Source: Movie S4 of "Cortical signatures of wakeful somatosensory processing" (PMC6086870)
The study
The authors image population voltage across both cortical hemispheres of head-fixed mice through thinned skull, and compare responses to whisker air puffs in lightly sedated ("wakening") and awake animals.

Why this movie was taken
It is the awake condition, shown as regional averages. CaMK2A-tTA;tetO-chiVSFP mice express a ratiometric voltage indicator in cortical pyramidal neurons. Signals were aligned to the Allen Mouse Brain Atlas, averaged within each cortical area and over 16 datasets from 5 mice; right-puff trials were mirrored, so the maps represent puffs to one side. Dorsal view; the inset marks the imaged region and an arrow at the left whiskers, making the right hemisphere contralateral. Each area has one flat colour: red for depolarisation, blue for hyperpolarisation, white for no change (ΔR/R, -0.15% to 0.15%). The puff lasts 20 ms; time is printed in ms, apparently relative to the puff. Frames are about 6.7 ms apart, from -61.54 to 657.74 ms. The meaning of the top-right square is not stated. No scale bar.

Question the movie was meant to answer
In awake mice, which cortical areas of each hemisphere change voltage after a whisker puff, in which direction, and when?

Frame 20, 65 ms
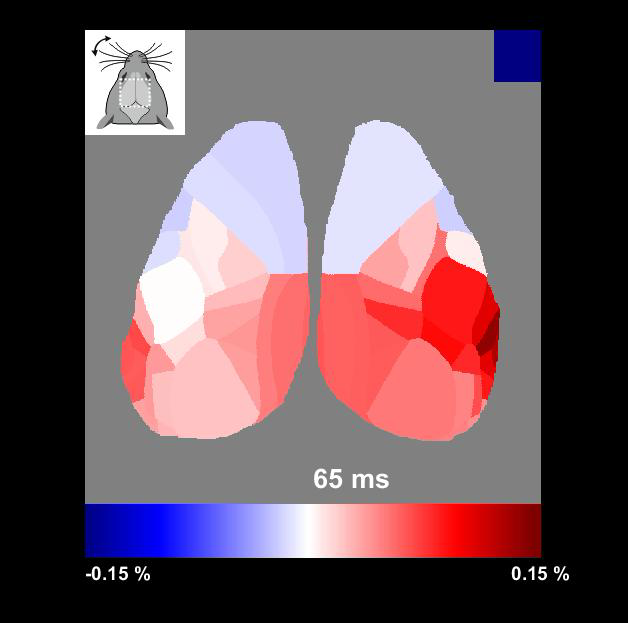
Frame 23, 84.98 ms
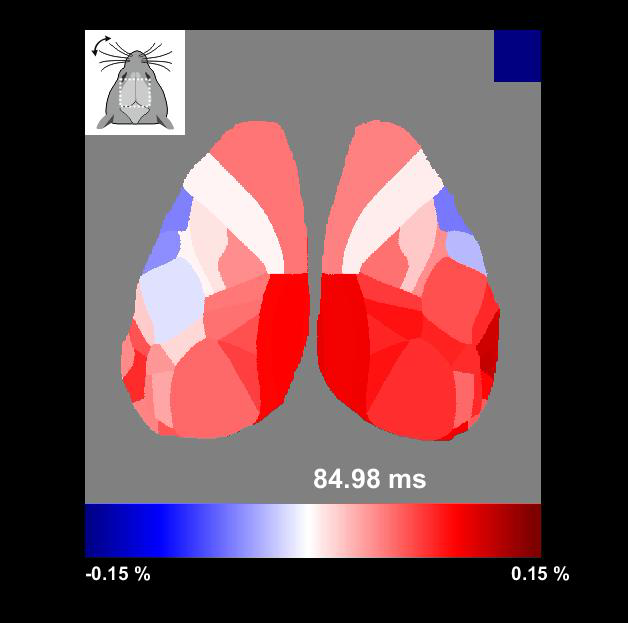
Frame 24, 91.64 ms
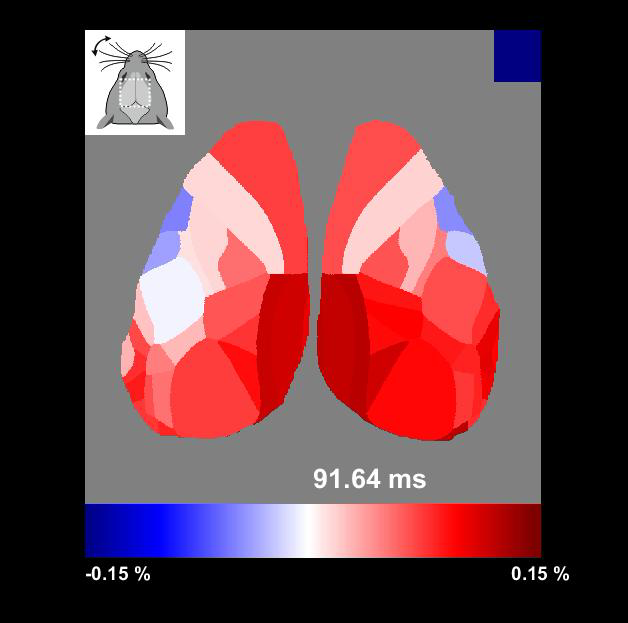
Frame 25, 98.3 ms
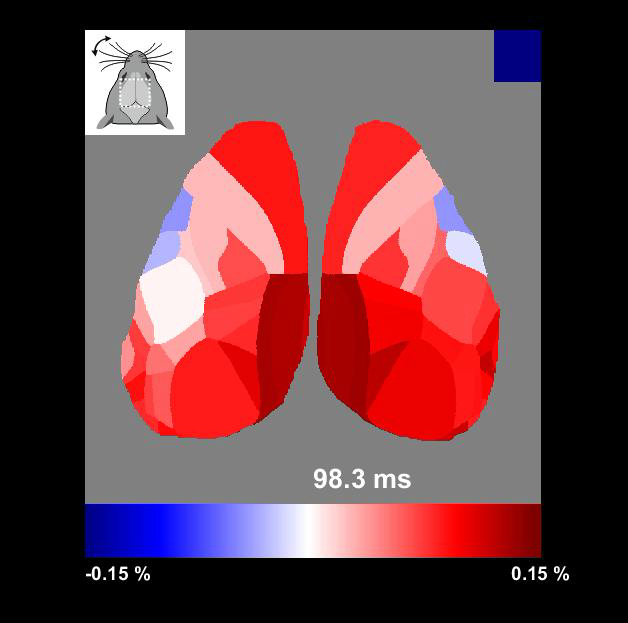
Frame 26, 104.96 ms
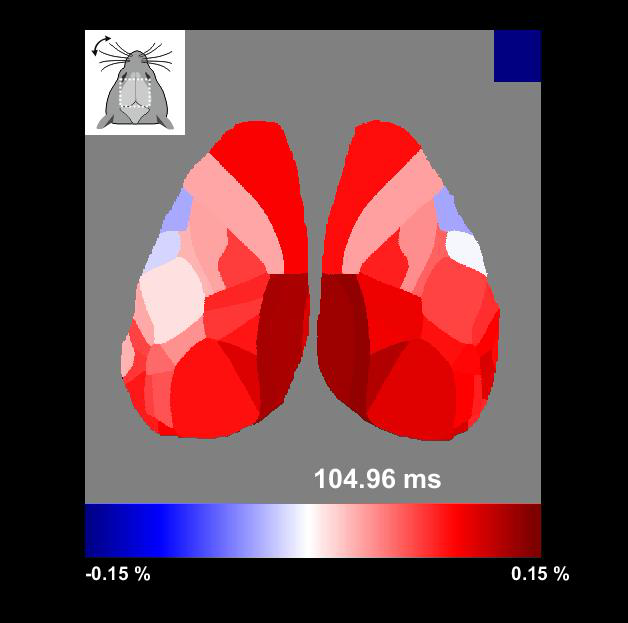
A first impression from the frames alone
Face and mouth cortex hyperpolarises almost symmetrically after a one-sided whisker puff while most of dorsal cortex depolarises. The front and rear anterolateral areas are clearly below baseline in both hemispheres at 78-91 ms and the front ones remain so until about 131 ms, while retrosplenial, visual, secondary motor and contralateral barrel cortex are strongly depolarised. Surround inhibition from contralateral barrel cortex should be strongest on that side (inference), yet the dip is about as deep ipsilaterally. This suggests a bilateral source, such as motor corollary suppression, reduced background orofacial input when the animal pauses licking, whisking or sniffing, or shared thalamic inhibition.

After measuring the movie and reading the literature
Whisker puff briefly quiets face cortex both sides
After a puff on one side's whiskers, the average voltage in mouth and nose cortex of awake mice briefly drops on both sides while most of the cortex is excited, which the authors already described as a hyperpolarisation passing from motor to face cortex.

Two decisive tests could not be run: whether each mouse shows the dip, and whether left and right puffs agree before mirroring. Everything awake here is one grand average (16 datasets, 5 mice).

When a mouse's whiskers are puffed on one side, opposite barrel cortex depolarises first, and by about 80-110 ms most of dorsal cortex follows. The first reader noticed that a strip at the front edge of both hemispheres goes the other way. That is correct: 4 of 4 face areas, mouth and nose on each side, go below baseline. Mouth cortex reaches -0.051% ipsilaterally and -0.054% contralaterally at 78-85 ms and stays negative from 65 to about 135 ms. Nose cortex is uneven, -0.047% ipsilateral and -0.031% contralateral.

The pixel movie of the same data rules out edge noise: inside the edge, 88-99% of pixels are negative at 72-92 ms on both sides, against 41-56% at baseline. The band extends through lateral motor cortex and, on the puffed side, into barrel cortex; mouth and nose hold only about a quarter of it.

Equal depth does not show a bilateral source. Contralateral face cortex first depolarises more, so its fall is 1.5-1.6 times larger, and almost the same ratios appear in lightly sedated mice, 1.4-1.6. The trough therefore looks like a weaker remnant of the sedated hyperpolarisation. In motor and ipsilateral barrel cortex that awake hyperpolarisation deepens as alertness falls. Against this, ipsilateral mouth cortex barely depolarises before it drops, and bilateral motor cortex dips first (58-65 ms), so a shared inhibitory input remains possible but untested.

Drowsiness matters. Two awake traces with sedated-like responses were kept. Removing such a share leaves the mouth dip (-0.042/-0.034% at a weight of one fifth) but abolishes the contralateral nose dip. Vessel-shaped lines exist, yet peak near 152 ms, when face cortex is already positive. The early frontal patch ends on a straight line that ignores area borders, so skull or window optics may affect that stage. Without face video, corollary suppression and paused sniffing cannot be judged.

The paper already reports the finding: a largely bilaterally symmetrical hyperpolarisation passing from secondary to primary motor cortex, then mouth and nose areas, mapped in Figs 3B and 4B. It plots no mouth or nose trace. A related trained suppression of orofacial cortex after whisker deflection is published (PMC8285666). What remains is quantification, so interest is low.

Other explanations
1. Dedicated bilateral frontal, corollary or thalamic suppression of face cortex in alert mice (about 25%). For: near-symmetrical mouth trough; bilateral MOs/MOp dip first. Against: contra-dominant fall, same ratio as sedated. No behaviour or silencing data.
2. Drowsy datasets inside the awake average (contributor, about 40%; sole cause, about 10%). For: Supplementary Fig S3 marks 2 kept awake traces with wakening-like responses. Subtracting S2 at weight 2/16 leaves minima of -0.046/-0.043 (mouth ipsi/contra) and -0.038/-0.014 (nose); at 2/10, -0.042/-0.034 and -0.032/-0.002, so the contra nose dip vanishes; at 1/2 contra mouth vanishes as well. Against: mouth on both sides and ipsi nose survive at either plausible weight. True weights are unknown.
3. Paused licking, whisking or sniffing (about 5-10%, untestable). Motor reactions are not excluded by the authors; onset by 65 ms looks early (inference).
4. Vessel, motion or skull-optics artefact (about 8% for the face dip). For: vessel-shaped lines in S3; the early frontal patch ends on a straight line near y 205 in both hemispheres that ignores area borders; lateral cortex is only partly in the window. Against: the midline vessel signal is largest at about 152 ms, when face areas are already positive; correlation with the face trace -0.11. The artefact risk for the frontal stage is higher and unresolved.
5. Edge pixels or noise: rejected.
Percentages for contributors overlap with the main explanation.

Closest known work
PMC6086870 (source, opened): nearest; same observation in words and maps. Left as new: only the face-area numbers, the uneven nose dip, and the contra-dominant falls.
PMC8285666 Esmaeili 2021 (opened, passages): whisker deflection transiently suppresses orofacial sensorimotor cortex (tjS1, tjM1) in widefield calcium and tjM1 spikes, linked to withholding licks. Differs: trained expert mice, hit trials, illustrated at 170 ms; here passive, voltage, about 65-135 ms, both hemispheres.
PMC8410938 (opened, passages): Butterfly voltage imaging, awake; a whisker puff hyperpolarises forelimb S1 and paw stimulation hyperpolarises barrel cortex at about 120 ms. Differs: contralateral hemisphere only, other area.
PMC6859494 Mayrhofer 2019 (opened, passages): locates tjM1; no such suppression in the passages read.

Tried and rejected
- Edge-pixel artefact: rejected.
- Vessel time course as the cause: not supported, correlation -0.11.
- Drowsy contamination as sole cause: not supported at weights 2/16 or 2/10 for mouth and ipsi nose; can explain contra nose.
- Repeated frames: no identical neighbours in S4.
- Discarded samples: first MOp points near a border (resampled); SSs_R in S2 outside cortex; front_med_R off the mask.
- Per-mouse and unmirrored tests: cannot be run.
- Searches gave no other passive bilateral mouth/nose voltage report in the titles and openings shown.

